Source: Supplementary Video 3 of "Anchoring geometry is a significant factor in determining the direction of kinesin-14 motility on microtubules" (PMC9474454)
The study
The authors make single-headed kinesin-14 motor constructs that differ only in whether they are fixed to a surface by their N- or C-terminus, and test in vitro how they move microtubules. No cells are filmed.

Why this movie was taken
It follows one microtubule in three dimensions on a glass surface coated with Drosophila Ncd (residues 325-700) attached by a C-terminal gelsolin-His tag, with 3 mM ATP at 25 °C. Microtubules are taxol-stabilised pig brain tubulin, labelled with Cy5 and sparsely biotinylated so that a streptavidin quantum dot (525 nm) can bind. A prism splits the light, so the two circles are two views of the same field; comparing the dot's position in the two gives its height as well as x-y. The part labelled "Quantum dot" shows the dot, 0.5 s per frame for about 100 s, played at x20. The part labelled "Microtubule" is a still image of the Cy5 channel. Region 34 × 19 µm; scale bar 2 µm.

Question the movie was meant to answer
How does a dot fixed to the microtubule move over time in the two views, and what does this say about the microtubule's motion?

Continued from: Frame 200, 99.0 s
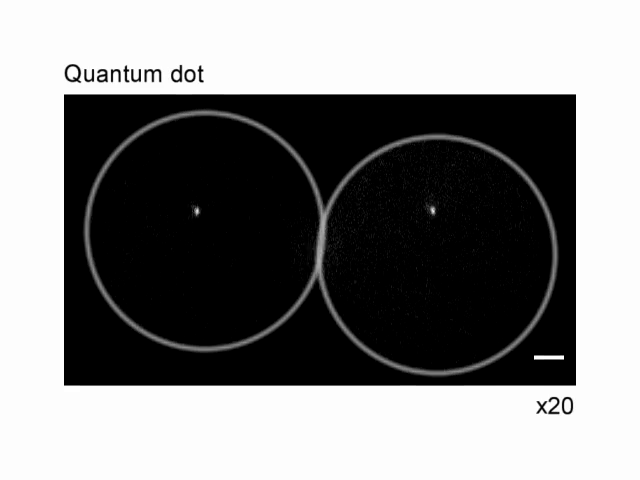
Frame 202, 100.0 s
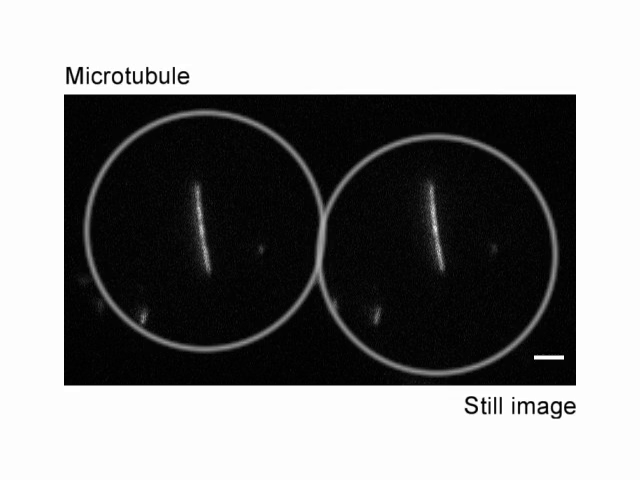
The carrier itself now appears: a single microtubule about 6 µm long, shown by its Cy5-tubulin. It is similarly sharp and gently curved in both views, as expected for a filament held near the glass along its length. The last quantum-dot position falls on or beside it, roughly 2 µm behind its leading end, so the dot probably sits on its side wall. The dot's starting position lies nearly 2 µm beyond the trailing end, so the still must belong to the end of the run.

The length gives scale to the motion: by the end the filament had moved about its own length, so nearly all the motors beneath it would be new. Where the two overlap, the filament lies along the track the dot took, and only its leading part points back toward the original heading. A straight, well-held filament suits the corkscrew seen in the dot, since a strongly bent one would resist turning on its axis. The ends are unmarked, so polarity is still unknown, and a still image cannot itself show rotation.

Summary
This is a purified motility system: single Ncd heads, anchored to glass by their C-termini, bind a microtubule, hydrolyse ATP, stroke and release. Many heads must probably share the work, because one anchored head cannot reach along micrometres of lattice. The heads drive the microtubule as a corkscrew. The attached quantum dot travelled about 1.7 µm by 26 s, 3.8 µm by 61 s and 5.5 µm by 91 s, reaching roughly 5.9 µm by 97.5 s, at a mean of just over 60 nm/s and with no reversal. On the way it circled the filament's axis about 17 times, once per 0.33 µm or 5–6 s. Glide and spin both nearly stopped at 32–35 s, then recovered together. The image fades from 98.5 s, so the apparent stillness at 99 s is weak evidence. The Cy5 still shows a microtubule about 6 µm long. The dot's starting position lies nearly 2 µm beyond one end of it, while its final position falls on it, so the still was taken after the filament had moved along most of this path.

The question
The movie answers this. The dot moves persistently one way along a nearly straight path (0.0, 26.4, 61.2 and 91.0 s). In both views it also swings about 55–60 nm from side to side, as expected for a dot on a rotating 25-nm filament. The spacing of the two views, which reports height, oscillates with the same period about a quarter turn later. That order stays the same throughout, so the filament rotates in one sense. Drift in the plane or a bent track would move both views alike and cannot explain this. Heads held by the C-terminus therefore produce torque as well as thrust. The handedness cannot be read without the sign of the height scale. The unmarked ends leave polarity unknown here; in the study's polarity-marked movie, C-terminally held Ncd glides microtubules with the minus end leading, which indicates a plus-end-directed motor.

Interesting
One turn per 0.33 µm is far tighter than the protofilament supertwist of several micrometres (PMC4569553) and tighter than the 0.5–2 µm reported for full-length Ncd (PMC7244531). It amounts to one protofilament for about every three tubulin repeats. The head itself may have a sideways stroke, since other single-headed kinesins also generate torque (PMC7876049). I am confident of the turning, less so of its cause. Calibrated height tracking on polarity-marked filaments at several motor densities would give handedness and test the comparison.

The slow spell at 32–35 s could reflect heads that release slowly, a sparse patch of motors or the dot rubbing on glass. The spin stalled with the glide, so the two seem coupled, but the dot passed the same orientation in other turns without stalling, which makes rubbing less likely. Confidence is low to moderate. Varying motor density, mixing in inactive heads and tracking several dots per filament could separate these.

The pace of about 60 nm/s is below the roughly 170 nm/s of two-headed Ncd (PMC2906495), yet in the companion movie single heads held by the N-terminus are more than ten times slower than those held by the C-terminus. A lone neck may be a poor lever, and the C-terminal end, which can dock like a neck linker (PMC2906495), may transmit the stroke better. This is speculative. Measuring single-head strokes and binding times in an optical trap for both anchorages would test it.

The path also turns gradually to one side, from about 3° off its starting axis in the first 26 s to about 11° at 61–91 s. The leading tip may have been caught off-axis, or the heads may steer it. Tracking many filaments would show whether turns favour one side.

